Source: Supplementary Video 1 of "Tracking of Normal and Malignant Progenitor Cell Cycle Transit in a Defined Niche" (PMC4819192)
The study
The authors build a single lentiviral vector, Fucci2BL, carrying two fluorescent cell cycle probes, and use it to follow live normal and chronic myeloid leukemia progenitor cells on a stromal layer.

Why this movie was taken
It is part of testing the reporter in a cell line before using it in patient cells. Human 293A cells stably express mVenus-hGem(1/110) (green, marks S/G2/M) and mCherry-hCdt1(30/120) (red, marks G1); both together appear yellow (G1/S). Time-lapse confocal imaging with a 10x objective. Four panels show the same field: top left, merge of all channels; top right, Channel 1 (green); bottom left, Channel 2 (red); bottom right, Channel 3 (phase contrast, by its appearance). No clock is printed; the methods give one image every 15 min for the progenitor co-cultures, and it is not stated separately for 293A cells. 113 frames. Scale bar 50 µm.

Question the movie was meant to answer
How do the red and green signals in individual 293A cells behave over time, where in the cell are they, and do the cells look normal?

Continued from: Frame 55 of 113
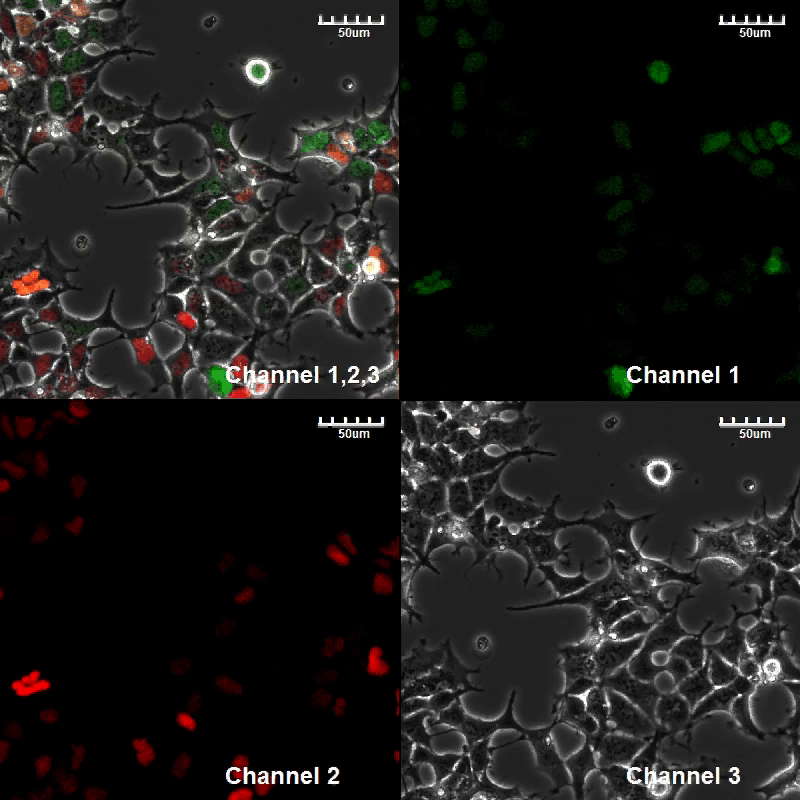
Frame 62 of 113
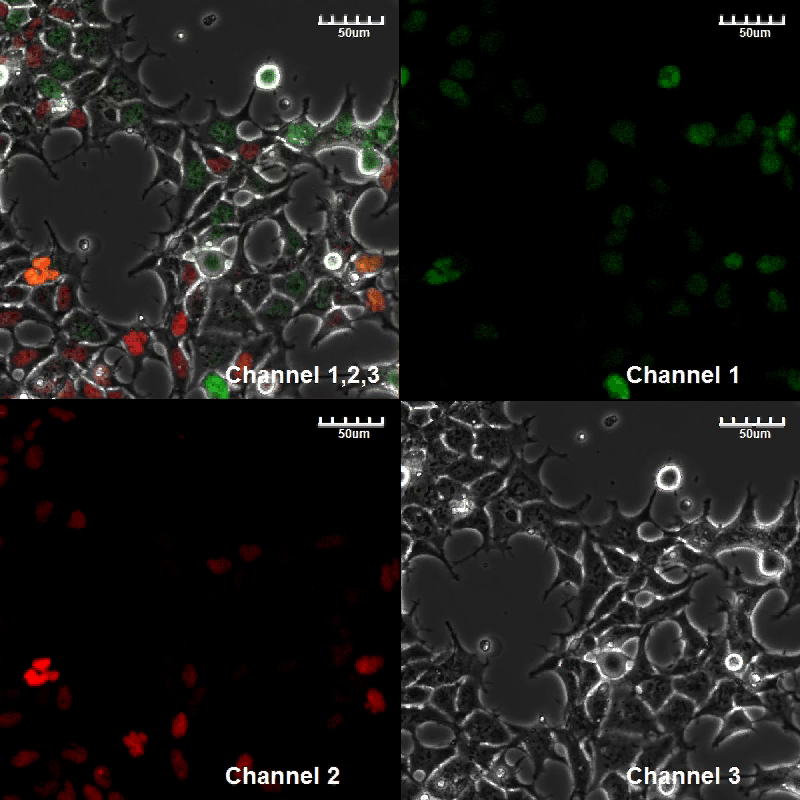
The main change is a further run of S-phase entry in the right island, with no clear completed division. A nucleus below the bridge loses its last mCherry-hCdt1 by frame 59–60 and keeps weak mVenus-hGem in the same outline. At the upper right, a brighter one fades to almost nothing while mVenus-hGem becomes visible in it. Both fit Cdt1 destruction while geminin builds up. A central nucleus also loses mCherry-hCdt1 over about five intervals, but I see no mVenus-hGem rise in it yet. Near the bridge, two nuclei brighten in mCherry-hCdt1 together, probably early G1 cells, possibly sisters.

At the right edge, a phase-bright cell separates from the mCherry-hCdt1 cells with mVenus-hGem alone, so its earlier overlap was stacking. Flat nuclei left behind carry both reporters and are better G1/S candidates.

At the left, a strongly double-labelled cluster of lobes only folds into a tighter group. It may be a multinucleate cell or several crowded nuclei, and holds both signals without a handover.

A central mVenus-hGem cell rounds up in the last interval, and another has rounded at the upper right; both may be entering mitosis.

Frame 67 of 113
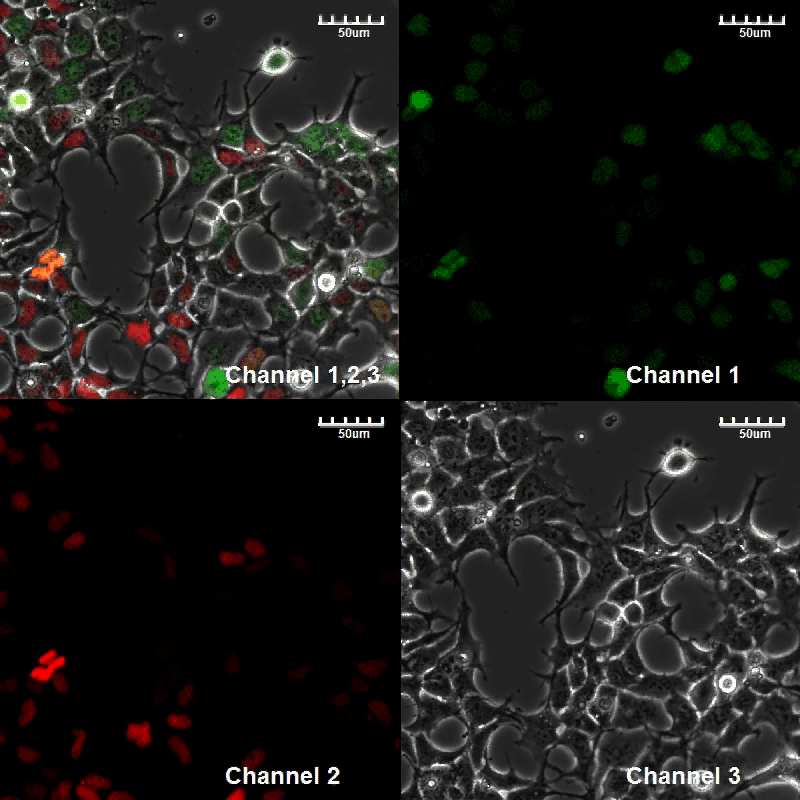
Three cells in the right island leave mitosis. At the upper right, the rounded mVenus-hGem cell becomes a doublet at frame 63 and its two daughters lie unlabelled by 65–66. The central rounded cell loses its signal over about two intervals as pale bodies appear and flatten, supporting my suggestion that it was entering mitosis. The cell just above is still fairly flat at first, then rounds with mVenus-hGem intact and, one interval later, is a crisp, unlabelled doublet. Nearby mVenus-hGem nuclei stay visible, so APC/C acting cell by cell on geminin is the likely cause. Beside the upper-right daughters, a lobed mVenus-hGem cell rounds at 64–65, and lobed signal is still there at 67, so it probably re-spreads undivided.

At the right edge, the two flat double-labelled nuclei dim in mCherry-hCdt1 while keeping mVenus-hGem, the upper one further along. This supports G1/S handover there.

Not every double label behaves this way. The left lobed cluster rearranges but keeps both reporters strongly. A round upper-left cell also carries both and stays round without dividing; mitotic delay, damage or overlap could explain it.

The isolated cell sends out thin processes with mVenus-hGem intact, so it is alive and undivided.

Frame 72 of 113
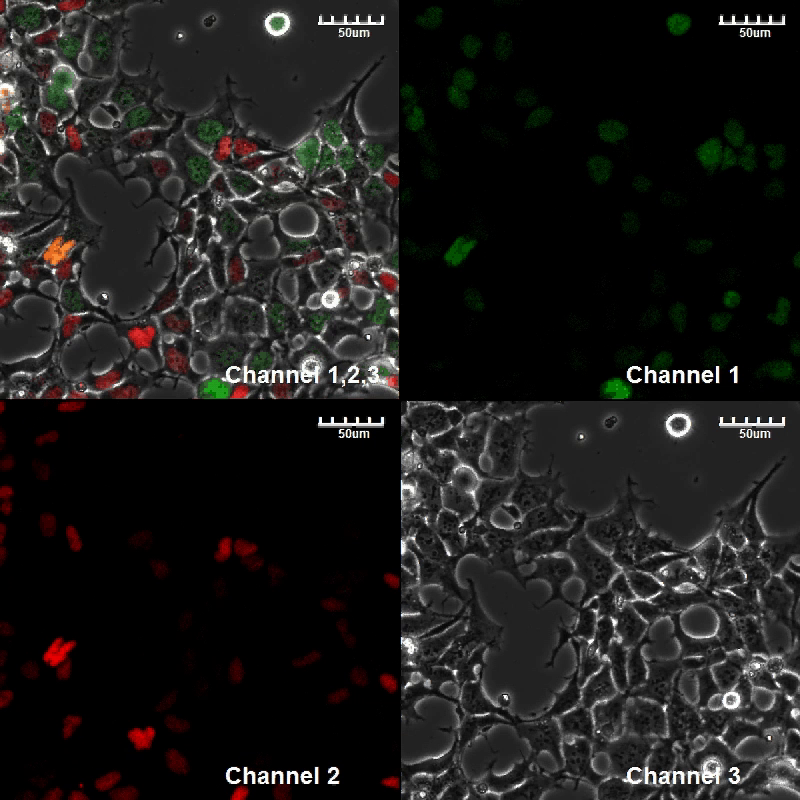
Two flat nuclei hand over from one reporter to the other. Low in the right island, a nucleus with both reporters loses mCherry-hCdt1 over about four intervals and ends with mVenus-hGem alone. The lower double-labelled nucleus at the right edge follows the same course. Loss of one signal while the other remains fits Cdt1 destruction at S-phase entry.

Mitosis runs faster. The crisp doublet flattens within one interval, while beside the long-rounded bright cell an mVenus-hGem cell rounds and, an interval later, is gone as a labelled sphere. APC/C probably destroyed geminin at division, though daughters are not resolved. An upper-left mVenus-hGem cell has rounded since frame 71, possibly entering mitosis.

The upper-left double-labelled sphere drifts to the edge of view by 71. At 72 two small, stacked bodies with mCherry-hCdt1 and little mVenus-hGem lie there. A late division fits better than death, but the cell is partly out of view.

The left lobed cluster still keeps both reporters while rearranging, and a nearby mCherry-hCdt1 nucleus remains lobed, so abnormal nuclear shape is not confined to S/G2. The isolated cell withdraws its processes and rounds again with mVenus-hGem intact.

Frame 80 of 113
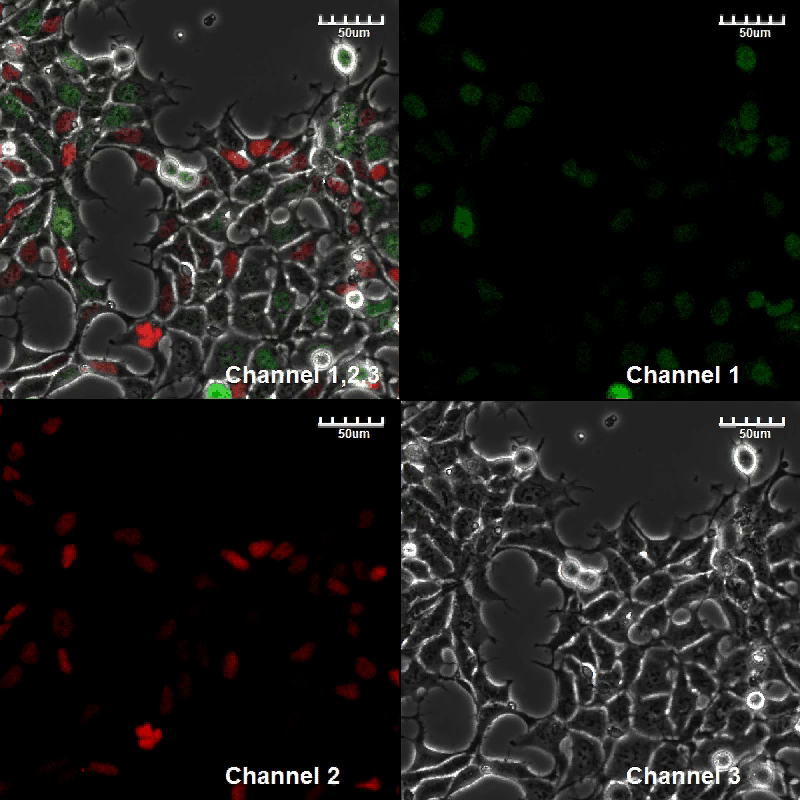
The lobed, double-labelled cell beside the left gap finally makes the G1/S handover. Its mCherry-hCdt1 falls steadily from about frame 71, over roughly ten intervals, to a trace at 80, while mVenus-hGem stays level. Flattening would dim both, so the selective loss points to Cdt1 destruction after a long delay. The lower lobed mCherry-hCdt1 nucleus keeps its signal strongly, so a lobed shape does not itself set the timing.

Mitoses run alongside. On the right island's upper edge two neighbours divide in turn: the first mVenus-hGem cell rounds at 75–77 and gives way to paler bodies at 78; the flatter neighbour then rounds at 79 and is a joined doublet at 80, with mVenus-hGem reduced but present in both halves. Near the right tip, a cell stays round and bright from 73 to 76, becomes two labelled bodies at 77 and fades over the next intervals. In the upper left, the rounded cell widens at 73 and is unlabelled at 74, and a cell at the free edge rounds at 78–79 and loses its label at 80. APC/C can thus finish destroying geminin after cytokinesis.

The isolated cell nears the right tip, still labelled and undivided.

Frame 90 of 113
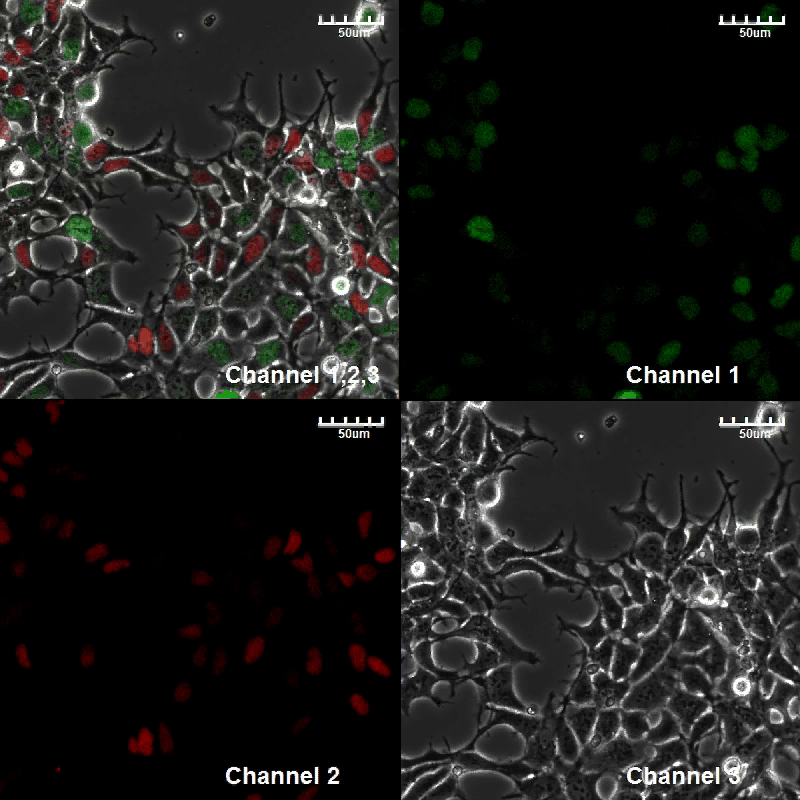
Mitoses and S-phase entries run side by side. On the right island's upper edge the joined doublet flattens into the sheet by frame 81 without distinct mVenus-hGem, consistent with APC/C finishing geminin destruction after cytokinesis. Two right-island cells with weak mVenus-hGem round at 87–89 and give way to pale bodies at 90, and an upper-left cell rounds and is nearly unlabelled at 89.

One of three neighbouring mCherry-hCdt1 nuclei along the right island's top loses that signal over about nine intervals and keeps mVenus-hGem in the same outline, a clear G1/S handover. A stretched nucleus in the lower left loses mCherry-hCdt1 in about four intervals, with only faint mVenus-hGem.

The two lobed cells still differ. The left one keeps mVenus-hGem alone and undivided, supporting a stable S/G2 state; the lower one holds strong mCherry-hCdt1 until about 86, then starts to dim as its lobes rearrange, perhaps leaving G1.

As the left island's free edge retracts, two mVenus-hGem cells round up late, from mitotic entry or lost adhesion. Another rounds at the right tip. The isolated cell moves away from that tip, labelled and undivided.

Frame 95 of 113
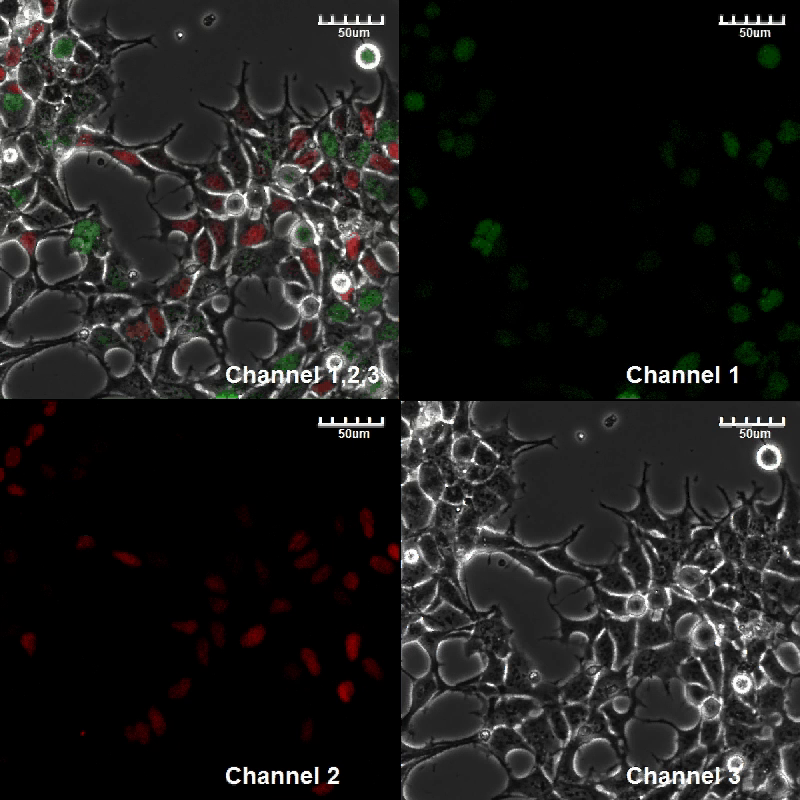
A run of mitoses passes through the right island. Near its left side, a cell rounds with mVenus-hGem by frame 93, keeps it one more interval, then becomes a pale, unlabelled doublet. A lower cell rounds at 93, turns oval and dimmer at 94 and is replaced by pale bodies at 95, while at the lower gap's edge a third rounds at 92 and is pale and paired at 93. A fourth is newly round and still labelled. Because each loses its signal separately, APC/C acting cell by cell at division is the likely cause.

The lower lobed cell loses more than half its mCherry-hCdt1 while its neighbour keeps its own. Its lobes also spread, so thinning contributes, but faint mVenus-hGem now lies in its outline and S-phase entry is probable. The left lobed cell remains mVenus-hGem alone.

Of the two cells rounded on the left island's retracting edge, the upper loses its label at 92 beside small phase-bright bodies, possibly mitotic exit, while the lower re-spreads with mVenus-hGem, as does the cell rounded at the right tip. Gaps open across the lower right island as cells pull apart and thin, apparently under tension. The isolated cell stays round, labelled and undivided.

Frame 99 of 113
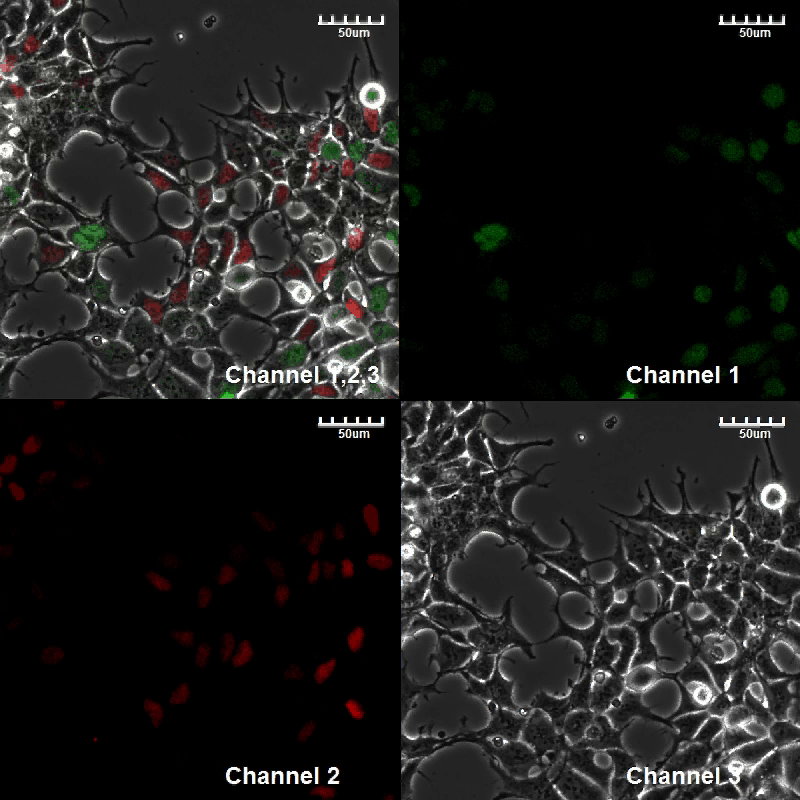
The last of the right-island mitoses finishes, and division also appears in the upper left. The right-island cell that was newly round is a paler doublet at frame 96 and then flattens without distinct mVenus-hGem. A rounded upper-left cell keeps its label through 96, is two dimmer labelled bodies at 97 and is unlabelled at 98. Just below, a second mVenus-hGem cell rounds and loses its signal at 98, and a brighter one beside it does so at 99, though their daughters are hidden. Mitotic exit is likely in all three. An oval cell rounding in the lower right island with faint mVenus-hGem is a new candidate.

The lower lobed cell's remaining mCherry-hCdt1 disappears while two neighbours keep theirs, strengthening S-phase entry, although its mVenus-hGem stays faint. A nucleus at the far left dims in mCherry-hCdt1 as it spreads, so flattening may contribute. The left lobed cell stays mVenus-hGem-positive and undivided as its lobes draw together.

Smooth-edged gaps spread through the sheet, suggesting contractile tension is outpacing adhesion. The isolated cell returns to the right tip, still round and labelled.

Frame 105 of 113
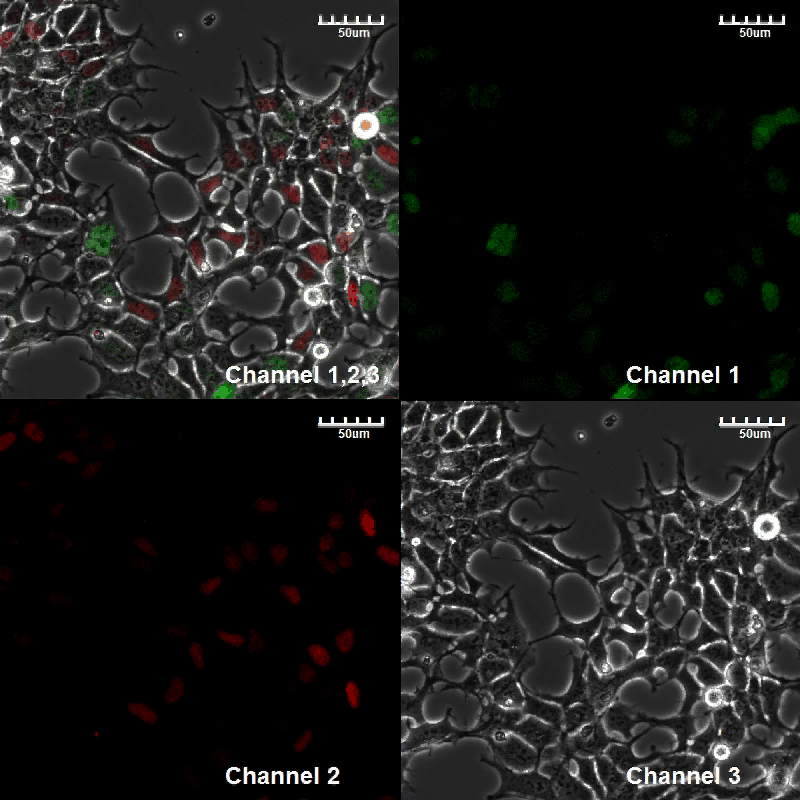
Two more cells in the right island finish mitosis. Near the upper right, a flat mVenus-hGem cell becomes a pale, rounded figure within one interval and then flattens without distinct label, while its labelled neighbour stays bright. The oval candidate lower down rounds with faint mVenus-hGem, becomes paired, unlabelled bodies by frame 101 and re-spreads. Both fit APC/C destroying geminin cell by cell at division. In contrast, the bright rounded cell in the lower right keeps mVenus-hGem without dividing. It has looked like this since about frame 58, far longer than any dividing cell here, so arrest or poor attachment is more likely than a normal mitosis.

The isolated cell appears to gain mCherry-hCdt1 from frame 102, but it has just slid onto a G1 nucleus that was already beside it and its own mVenus-hGem persists, so this is stacking, not G1/S.

The left lobed cell stays in S/G2, its lobes shifting. Gaps now remodel both ways: some merge or widen in the lower right while those at the left shrink, so contraction is not simply outpacing adhesion, as I suggested.

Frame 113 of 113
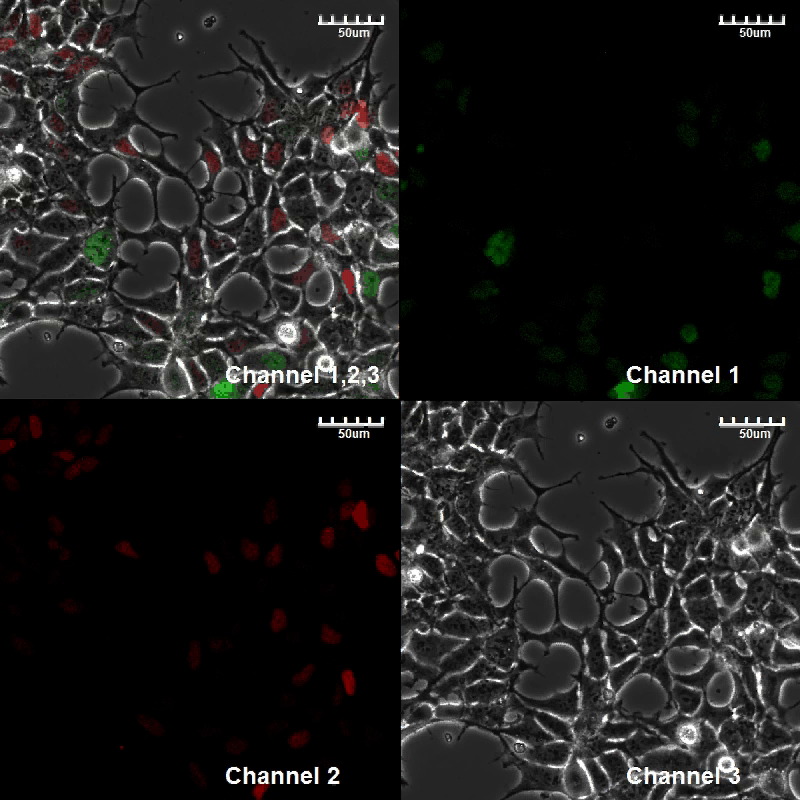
The isolated mVenus-hGem cell probably divides at last. Resting at the right tip, it stretches at frame 108, loses its label over the next two intervals and is a phase-bright, unlabelled doublet at 110 that then flattens unevenly. The labelled nucleus beside it is a neighbour that was already there. The sequence suggests its long rounding was poor attachment before a late mitosis. Next to it at the right edge, a second mVenus-hGem cell rounds at 108–110 and has lost most of its label at 111.

At the left edge, a cell rounds with mVenus-hGem at 109–110 and loses it by 112, and below it another rounds at 110–112 and is unlabelled at 113; both are consistent with APC/C action at mitotic exit. The bright lower-right round cell keeps its label and becomes granular, so damage is possible. The left lobed cell and the very bright cell at the lower margin remain labelled and undivided.

mCherry-hCdt1 strengthens in upper-left nuclei, consistent with G1 accumulation, while a lower-left nucleus dims without a clear mVenus-hGem rise, so S-phase entry there is unproven.

Below the central gaps, cells draw out radially around a granular focus, probably under contractile tension. Gaps split and reshape as cytoplasmic bridges move.

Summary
These 293A cells report cell cycle state through timed proteolysis. From other work, SCF-Skp2 removes the Cdt1 fragment in S phase and APC/C removes the geminin fragment from late mitosis through G1 (PMC10958192). The interval for these cells isn't stated; at the co-culture's 15 min, 113 frames would span about 28 h.

The population begins asynchronous, with mVenus-hGem (S/G2/M) predominating. From frames 7–8 a dense run of mitoses, lasting to about 35, turns rounded mVenus-hGem cells into unlabelled pairs, and mCherry-hCdt1 then builds up, putting many right-island cells in G1 by frame 27. S-phase entry is seen from the first frames and is commonest at 25–70. Mitoses continue singly or in small runs to the end.

Islands merge into a sheet that grows from roughly 45 to 80% of the field, while its gaps open and reshape as cells pull on one another. A few cells probably die.

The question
The movie answers this largely. At division mVenus-hGem falls within one to three intervals, often with some left in both halves of the doublet (9, 26, 44, 54, 80). At G1/S, mCherry-hCdt1 falls more slowly, usually over 7–13 intervals in tracked nuclei, while mVenus-hGem rises or stays in the same outline (1–13, 18–27, 25–37, 45–55, 70–81, 81–90). One sister pair was followed from division (13–14) to first mCherry-hCdt1 (17–19). I followed no cell through a complete cycle, and crowding hid many daughters.

Both signals are mainly nuclear in flat cells (1, 27, 113), though mVenus-hGem extends into some cell bodies (10) and fills rounded ones. Most cells look normal, spreading, contacting neighbours and dividing. Exceptions have lobed nuclei, prolonged rounding or debris. Without reporter-free controls, the movie cannot show whether the reporter causes these.

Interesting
Lobed nuclei can still cycle. One left cell carried both reporters from about frame 47 and lost mCherry-hCdt1 over 70–81 at steady mVenus-hGem, but remained undivided at 113. Another lost mCherry-hCdt1 at about 86–98, and lobed cells in the right island divided at 44 and 54. They may be polyploid after failed cytokinesis. I am sure of the timing, unsure of the cause. DNA and membrane stains, with tracking of ancestors, would test this.

Some cells stay labelled without dividing. A very bright mVenus-hGem cell at the lower margin kept its signal from about frame 6 to the end, and a round one from the right tip did so from about 18. The first may be arrested in S/G2 and the second damaged. I am fairly sure of the persistence; DNA content and death markers would separate these.

Rounding has two meanings. Many early rounded cells divided (7–22), so the right island's shared G1 at 27 probably reflects mothers dividing close together. Others re-spread with mVenus-hGem intact (the separate pair, the right tip), and the isolated cell stayed mostly round until its probable division at 110. A histone marker, stronger adhesive coatings and myosin inhibition would test what decides.

